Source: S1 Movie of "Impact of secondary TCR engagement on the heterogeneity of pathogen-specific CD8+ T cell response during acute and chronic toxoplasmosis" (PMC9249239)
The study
The authors infect mice with Toxoplasma gondii engineered to express the model antigen ovalbumin (OVA), and follow OT-I CD8+ T cells, whose receptor recognises an OVA peptide, to ask what meeting antigen again after priming does to these cells in the periphery and brain.

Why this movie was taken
It is a live companion to stained brain sections. Mice infected for four weeks with PRU-OVA parasites received 2 million activated OT-I cells intravenously; one week later brain explants were imaged by multiphoton microscopy. Green: OT-I cells with constitutive GFP (DPE-GFP, CD4 promoter); here green marks the cells and does not report receptor signalling. Red: tdTomato-expressing parasites, which in the brain can be replicating tachyzoites or tissue cysts; both stages express OVA. The yellow speckles are not explained. Single panel, 28 frames; frame interval not stated, no clock. Axis arrows: 38 µm each.

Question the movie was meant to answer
How do OT-I T cells behave in the chronically infected brain, and where are they relative to the parasites?

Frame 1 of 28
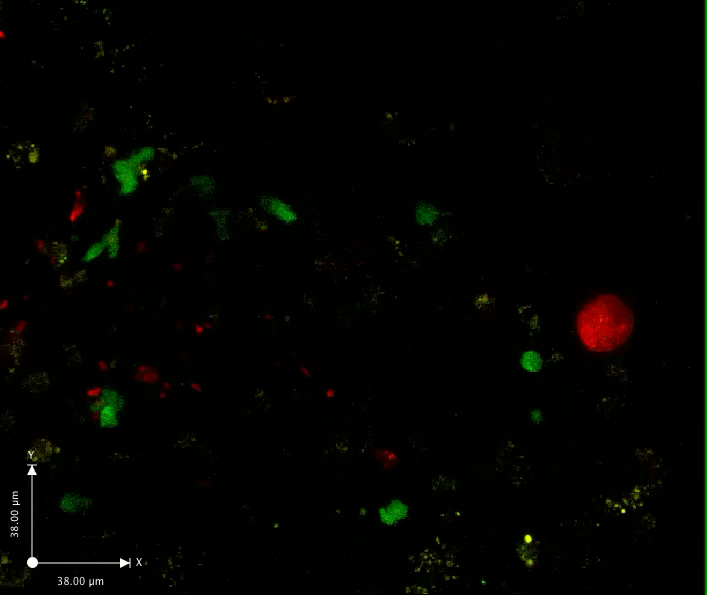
Four weeks into infection, Toxoplasma persists in the brain in two forms: slow-growing bradyzoites walled inside cysts within neurons, and occasional tachyzoites that replicate and lyse their host cells. CD8+ T cells restrain the parasite, but they can only recognise cells that present its peptides on MHC class I. Here both stages make OVA, so an OT-I cell could in principle find antigen around either. Whether a cyst-bearing neuron displays enough of it is less clear. The movie asks how transferred OT-I cells, a week after injection, move and position themselves among these targets.

About ten OT-I cells have already entered this tissue. Several are elongated or forked, the shape of T cells crawling through dense parenchyma, while others are compact and may be paused. One smooth tdTomato sphere, roughly 22 µm across, is most likely an intact cyst; the nearest OT-I cell is rounded and lies some 16–17 µm from its edge, with none touching it. Many small parasite bodies a few micrometres long, probably tachyzoites or parasite remnants, are scattered elsewhere, and more of the OT-I cells share that region. One OT-I signal abuts or overlaps such bodies; it has a brighter and a dimmer half, so it may be two overlapping cells, and a single frame cannot distinguish lasting engagement from passing contact. The unexplained speckles may be autofluorescent lipofuscin or phagocyte granules.

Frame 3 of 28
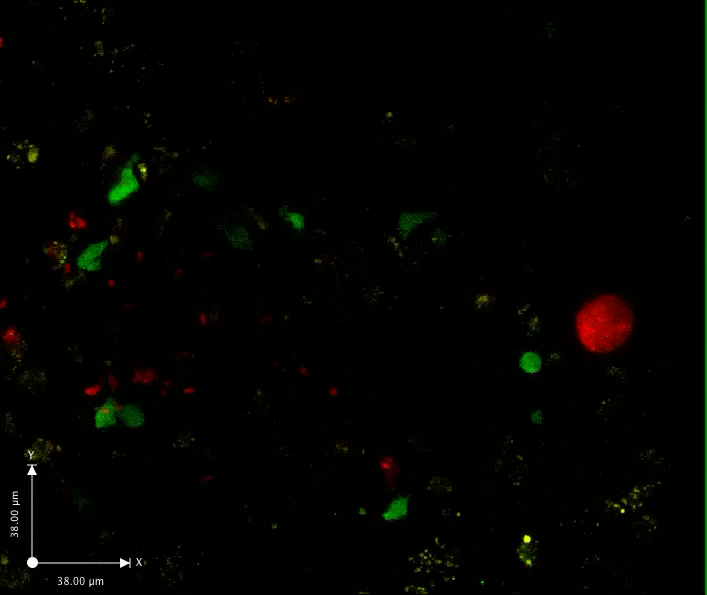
The OT-I cells are crawling through the parenchyma by reshaping themselves, while the cyst and speckles stay put, so this is real motility and not tissue drift. In the parasite-rich region, two cells advance roughly 5–6 µm: one trails a narrow tail, and the forked cell draws in one branch to become a wedge. Retracting the losing protrusion is probably how it commits to a path. Another cell fades, most likely leaving the focal plane.

The OT-I signal touching parasite bodies resolves into two cells side by side. They were probably overlapping neighbours; division is less likely, since bright and dim portions were already distinguishable and the dim one gains GFP as it emerges. The brighter one still overlaps parasite signal.

Small parasite bodies also shift, and one elongated body becomes a compact cluster. They may be motile tachyzoites or material carried inside moving host cells. Beside the cyst, the rounded OT-I cell neither moves nor reshapes and makes no contact, so cyst antigen need not explain its arrest.

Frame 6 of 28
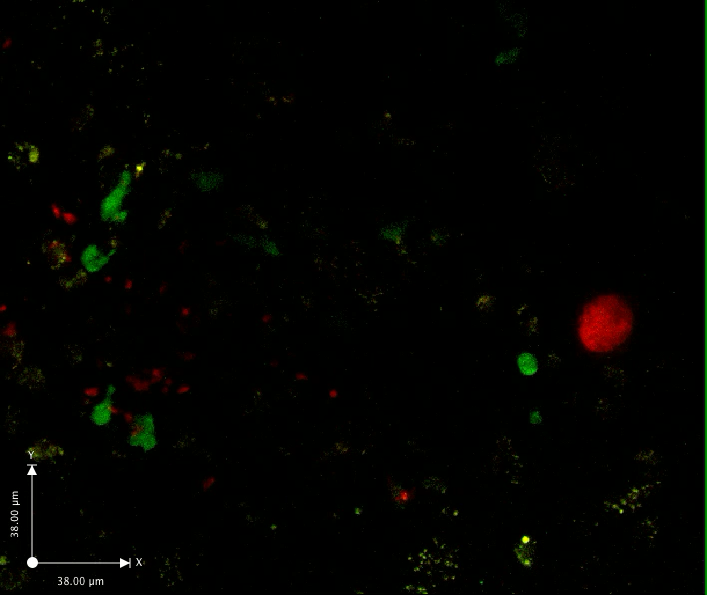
The OT-I cells divide into crawlers and cells that stay put while probing, even among the same parasite bodies. The overlapping pair has separated, supporting two individuals rather than one cell in contact with parasites. The dimmer member travels about 8 µm and now overlaps parasite signal, while its partner barely moves but extends a thin, knobbed process beside other bodies. Another cell near parasites swaps one protrusion for another without advancing, perhaps sampling local surfaces; local antigen could hold it, but GFP cannot report that.

Elsewhere, a parasite-bearing structure moves about 13 µm to an OT-I cell and overlaps it, then the GFP disappears while the tdTomato remains. The structure is a bright spot trailing a diffuse haze of tdTomato, which suggests a moving host cell or phagocyte around the parasite material, though parasite motility is possible. The OT-I cell most likely left the imaged plane, so the contact's true length is unknown and nothing here shows that either partner was killed.

The cyst stays intact, and its nearest OT-I cell stays almost round, nearly stationary and out of contact.

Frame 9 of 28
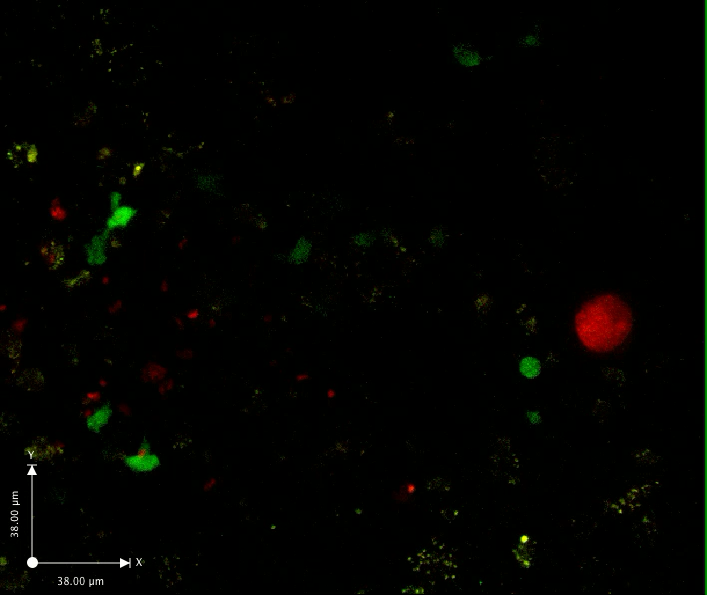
One OT-I cell now appears to carry parasite material with it. The dimmer member of the former pair crawls about 10 µm, and the tdTomato spot overlapping it follows for about 9 µm, ending at the base of its thin tail. This makes chance overlap less likely. The cell may be infected, since infected CD8+ T cells have been found in the brain during acute toxoplasmosis (PMC9765297), or it may be dragging an attached parasite or debris. Its former partner draws in its knobbed process yet stays beside neighbouring parasite bodies.

Higher in this region, the upper OT-I signal comes apart into a bright, rounded body and a dimmer, elongated one lying against it with a cleft between. Their summed GFP hardly changes, so no bright cell has newly entered; two cells that already overlapped are probably sliding apart, though one cell contracting, or a division, is possible. By the end a narrow process links the bright body to the OT-I cell below.

The steadiest crawling is away from visible parasites, where one OT-I cell covers about 15 µm at an even pace, as expected of searching without a stop signal. The cyst's nearest OT-I cell flattens briefly into an oval, then rounds up again without any approach.

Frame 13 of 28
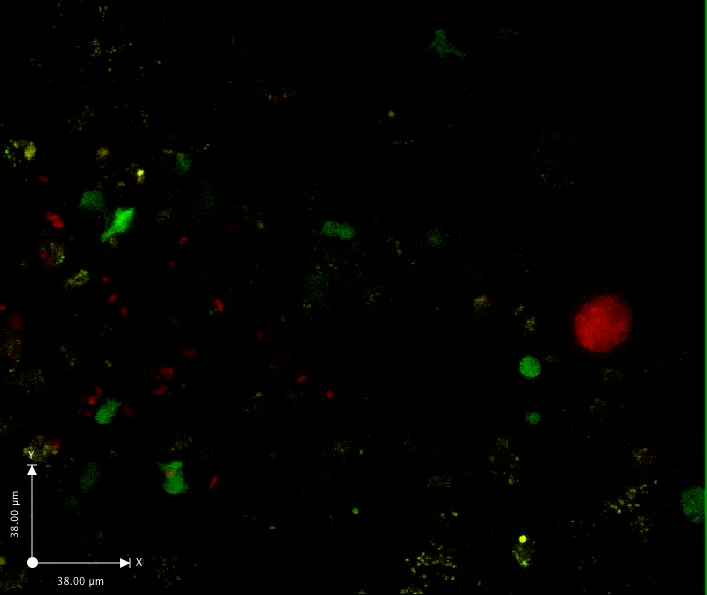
The OT-I cell with parasite material carries it onward: cell and tdTomato spot both travel about 13–14 µm while the cell bends from a crescent into a block. The spot stays in its rear half, then sits inside its outline, so chance overlap is now unlikely. Infection and a firmly attached fragment remain possible, and either way the load does not stop migration.

The bright cell higher up now has a distinct, dimmer OT-I cell standing clear of it, which supports two overlapping cells. The linked lower cell shrinks from view and the link does not last; whether it left the plane or slid up behind the bright cell cannot be told.

The parasite structure that had met an OT-I cell earlier loses its bright tdTomato spot within one frame, with no OT-I cell visible beside it. It probably left the plane, though destruction is not excluded. Between the parasite-rich region and the cyst, two OT-I cells converge to within one or two cell lengths, then one fades as the other keeps crawling, so no contact can be claimed.

The cell staying beside parasites briefly rounds, then extends again, moving only about 4 µm. One parasite body shifts about 10 µm with no OT-I cell visible nearby, so something else moves it: its own gliding, or an unlabelled host. The cyst and its rounded neighbour are unchanged.

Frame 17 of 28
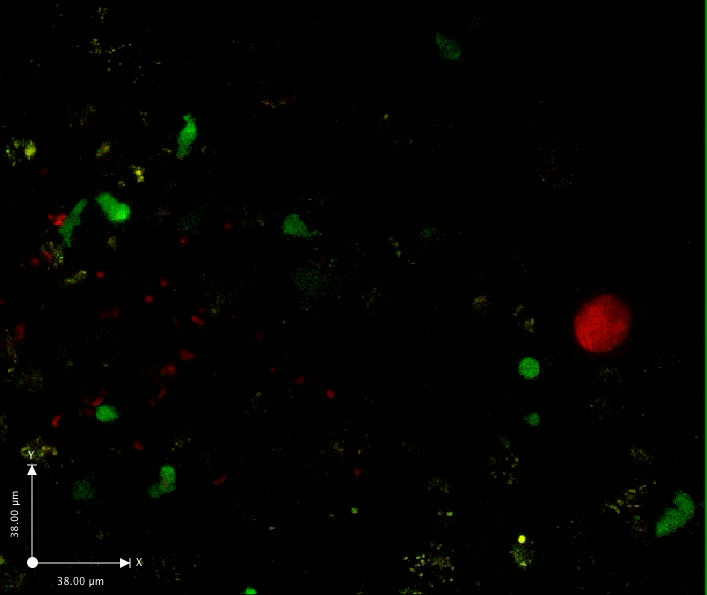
The OT-I cells are now searching the parasite-rich region in steps of travel, contact and pause. The dimmer of the two overlapping cells pulls free of its bright companion, bends into an arch and advances about 14 µm to a parasite cluster. It reaches the cluster midway through the interval, then lies stretched along it while the cluster remains visible. This is the clearest approach to contact so far, but it could reflect antigen recognition or simply a shared path. The companion rounds up, then elongates again nearly in place.

The cell carrying parasite material slows to about 4 µm while changing shape, with a faint tdTomato spot still inside. Its earlier travel makes this look more like a pause than lasting arrest. Another cell crawls about 16 µm toward the parasites with its tail trailing, too little to show attraction. A further OT-I cell brightens into view above this region and moves about 11 µm, in a direction that does not lead to the cluster.

The rounded cell by the cyst still does not protrude. It may be quiescent or dying rather than held by antigen, although its earlier brief flattening shows that its shape is not completely fixed.

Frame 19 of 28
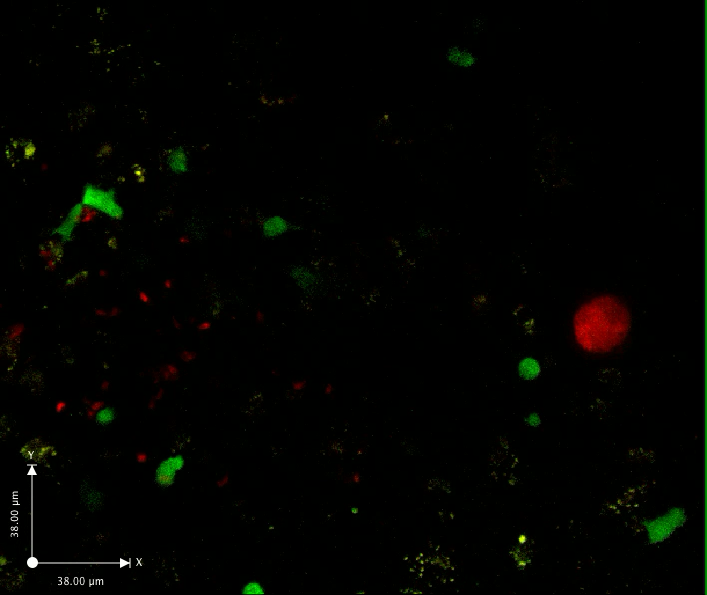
The OT-I cells are now contacting a parasite target that itself moves. The cluster beside the stretched OT-I cell shifts about 12 µm in two steps: it first strings out across that cell, then regroups on its other side, against the bright companion. Because the cluster crosses as a group while the stretched cell stays nearly in place, an unlabelled host probably carries it, though the parasites could move themselves. An infiltrating monocyte or T cell fits better than microglia: during acute brain infection, infected microglia stayed still while infiltrating immune cells transported parasites (PMC9765297). The companion spreads toward it, and the two T cells now meet at their tips with the cluster between them. This fits shared engagement of one infected cell, but the cluster could also be passing at a slightly different depth, and its tdTomato persists, so killing is not shown.

Two other OT-I cells crawl about 8–10 µm toward this region, still too few to establish attraction. The cell carrying parasite material gathers itself and then extends a new lobe, still advancing little. The cyst and its rounded neighbour remain unchanged.

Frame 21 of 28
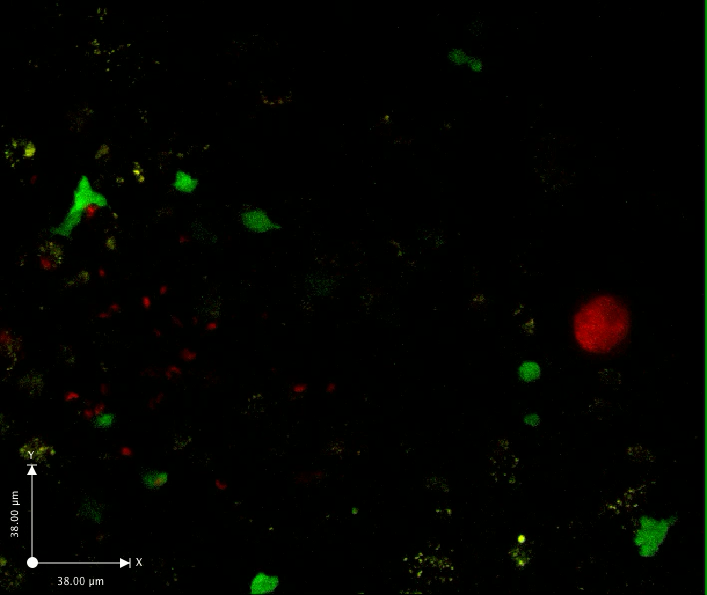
The two OT-I cells now close around one parasite target that has paused between them. The cluster that had travelled 12 µm shifts only about 2 µm and becomes more compact, while the bright cell swings its body some 5 µm toward its partner, so the pair forms an arch around it. Movement giving way to joint contact fits shared engagement, probably of one infected host cell. But the pause spans only a few frames, so it does not show that the T cells stopped the target. The tdTomato persists, so no killing is evident, and depth remains uncertain.

Other OT-I cells keep searching. Two near this region advance about 7–9 µm, one with its tail trailing, but neither heads straight for the pair. A distant cell draws into two lobes joined by a narrow waist, most likely squeezing through a gap; division is less likely but not excluded.

The parasite-carrying cell moves about 6 µm and dims, probably leaving the plane, with its tdTomato spot still inside. Two free-looking parasite bodies shift about 6 µm in different directions, so not tissue drift. The cyst and its rounded neighbour are unchanged.

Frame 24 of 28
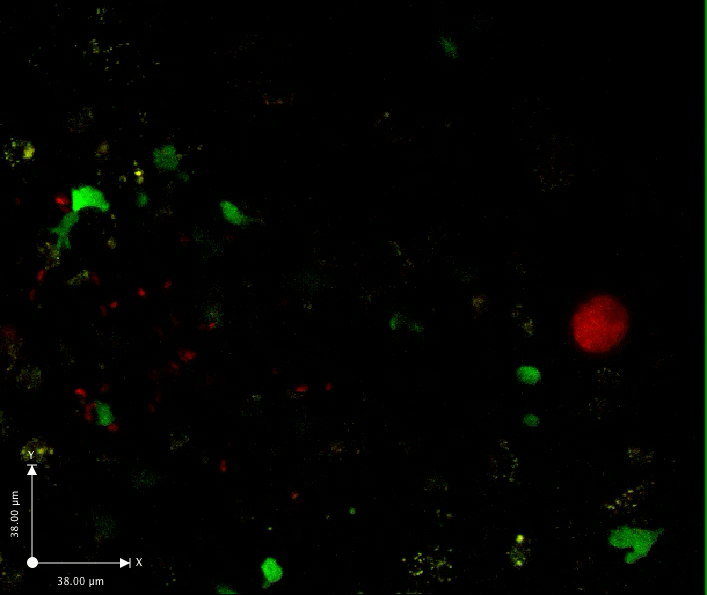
The parasite cluster reverses and crosses back between the two OT-I cells. It moves about 11 µm through their junction and emerges on the side it first came from, still touching the bright cell. The T cells remain joined: the bright one gathers into a wedge while its partner forks at the far end. Going in, pausing and coming back out along nearly the same line is what a crawling infected host cell might do, and it fits a one-way glide poorly; T cells shifting over it at another depth could add to the effect. Contact has neither immobilised the target nor extinguished its tdTomato.

Lower in the parasite-rich region, a nearly stationary OT-I cell becomes flanked when another parasite body travels about 10 µm to its edge, so encounters can arise from parasite movement too.

The distant two-lobed cell becomes one body and moves on, favouring squeezing over division. The parasite-carrying cell loses most of its GFP and its spot is no longer seen, probably because both leave the plane. Beside the still-intact cyst, the rounded OT-I cell flattens into an oval again without approaching, a small sign that it is not wholly inert.

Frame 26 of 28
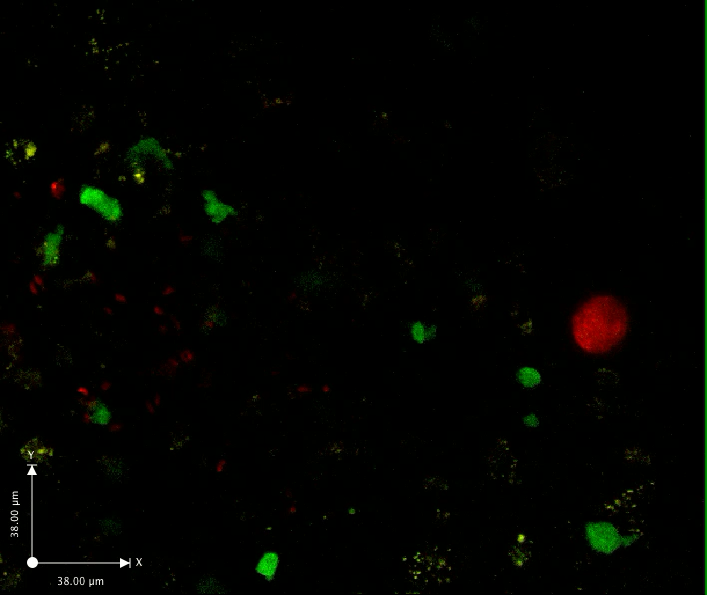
The OT-I pair has let go of its moving target, so their shared contact was temporary. Between one frame and the next, the junction between the two cells breaks and the cluster parts from the bright cell. By the end the partner has backed off about 8 µm with its fork drawn in, the bright cell has re-elongated about 4–5 µm away, and the parasite cluster has moved on nearly 6 µm, leaving a gap of about 6 µm. The cluster changes from strung-out to compact and keeps its tdTomato. Brief contacts can still deliver signals in lymph nodes (PMC6743022), but here I see no stable arrest or killing.

The lower OT-I cell, in contrast, stays against its parasite bodies, perhaps held by antigen. Others keep searching: one arches around a speckled structure, probably skirting a resident cell, while far from the small parasites another retracts its fork and crawls about 10 µm, tail trailing.

The cyst remains intact. Its neighbour rounds up only partly and lies about 18 µm from the cyst, no closer than before, so the flattening was a small change of shape and not an approach.

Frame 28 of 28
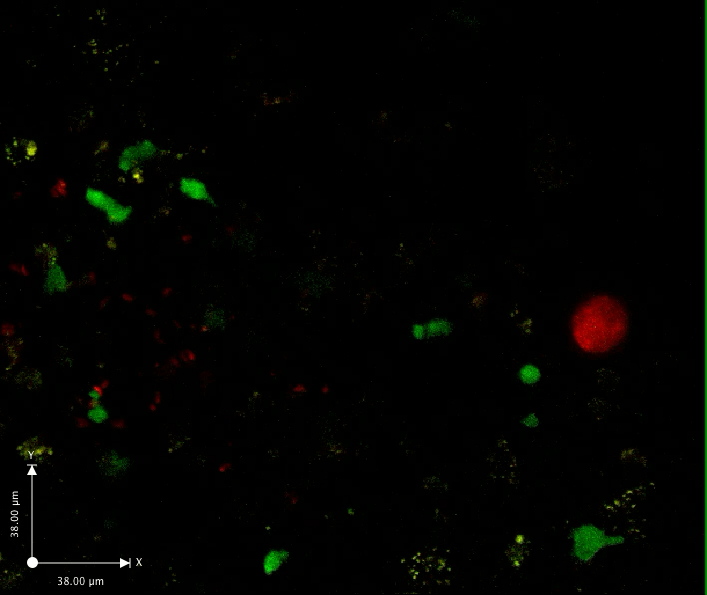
The OT-I cells end the movie with opposite responses to nearby parasites: one maintains contact while others move on. The lower cell keeps its body in place and extends a process about 7 µm long, ending in a small lobe against a parasite body that has itself shifted about 6 µm closer. Sustained contact plus this probing suggests antigen recognition, though physical confinement could also hold it, and the parasites remain visible.

The former pair stays apart. The partner crawls another 10 µm, sliding past stationary speckles, while the bright cell stretches beside an almost still cluster without re-engaging it. A cell that was forked streamlines and advances about 11 µm, tail trailing.

Some 45 µm from the cyst, another OT-I cell is pinched into two lobes. The waist stays at one place while the rear lobe shrinks and the front lobe grows and pushes on, as expected of a cell squeezing its body through a fixed gap; division or two overlapping cells are less likely. The intact cyst still draws no contact. Overall, T cells mostly search and meet small parasite bodies briefly, but one cyst cannot show that cysts are generally ignored.

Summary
Chronic Toxoplasma persists in the brain as cysts and, intermittently, as replicating tachyzoites. CD8+ T cells restrain it by recognising parasite peptides on MHC class I, so they must physically search the tissue. With no clock, I give times as frames.

Throughout frames 1–28, most OT-I cells crawl by extending and retracting protrusions, often trailing a tail, and several pause. Among the small parasite bodies, one cell travels with tdTomato material (frames 6–21), then fades, probably leaving the plane. Another stays beside parasites throughout and probes one with a process at frames 27–28. A third reaches a moving cluster by frame 15. The cluster crosses between it and a bright companion, pauses, then reverses back through their junction (frames 17–24); by frame 25 all three have parted. That cluster keeps its tdTomato, so killing is not shown. A different parasite structure, met by an OT-I cell at frames 4–6, vanishes at frame 12 with no T cell in view, probably out of plane. The intact cyst draws no visible contact; its nearest OT-I cell stays about 16–19 µm away and only flattens slightly (frames 6–7, 22–27).

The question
The movie answers partly. On behaviour, it is clear: OT-I cells are mostly motile and varied, with crawling, pausing and temporary contacts (frames 15–25) and one prolonged association (frames 3–28, less than about 5 µm of net travel). Earlier imaging likewise found mostly transient T cell contacts with CD11c+ cells in the infected brain and a smaller prolonged subset, not restricted to infected cells (PMC3174247). On position, several cells mingle with small parasite bodies, probably tachyzoites or infected-cell material, and none visibly contacts the cyst in any frame. This fits preferential engagement away from cysts, but one cyst in one plane cannot establish it; other work shows that CD8+ T cells can remove brain cysts (PMC11596037). Cells also crawl where no parasites are visible. Constitutive GFP cannot show whether any contact triggered the receptor, depth blurs true contact, and unknown frame intervals prevent speeds.

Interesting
1. An OT-I cell carries tdTomato material over more than 20 µm while crawling (frames 6–13, cargo still present at 21). It could be infected, which might spread parasites, or dragging debris. Infected CD8+ T cells occur in the brain in acute infection (PMC9765297). Co-transport is fairly certain here; infection is not. Three-dimensional imaging, then staining for a parasitophorous vacuole, would separate these.

2. Parasite bodies move up to about 13 µm, sometimes reaching OT-I cells that barely move (frames 6, 24), and one cluster goes out and comes back (frames 17–26). Mobile infected hosts could therefore help create encounters. The movement is clear, its cause uncertain. Infected microglia were stationary in acute infection, unlike infiltrating immune cells (PMC9765297), so labelling infiltrating monocytes, or inhibiting parasite gliding, would test this.

3. Two rounded OT-I bodies near the cyst hardly travel throughout, while others crawl. They could be quiescent, dying or physically confined; the smaller may be a fragment or a cell caught partly out of plane. Their persistence is clear, but a link to the cyst is a guess. Viability dyes, a receptor-signalling reporter and many cysts, including OVA-negative ones, would help.

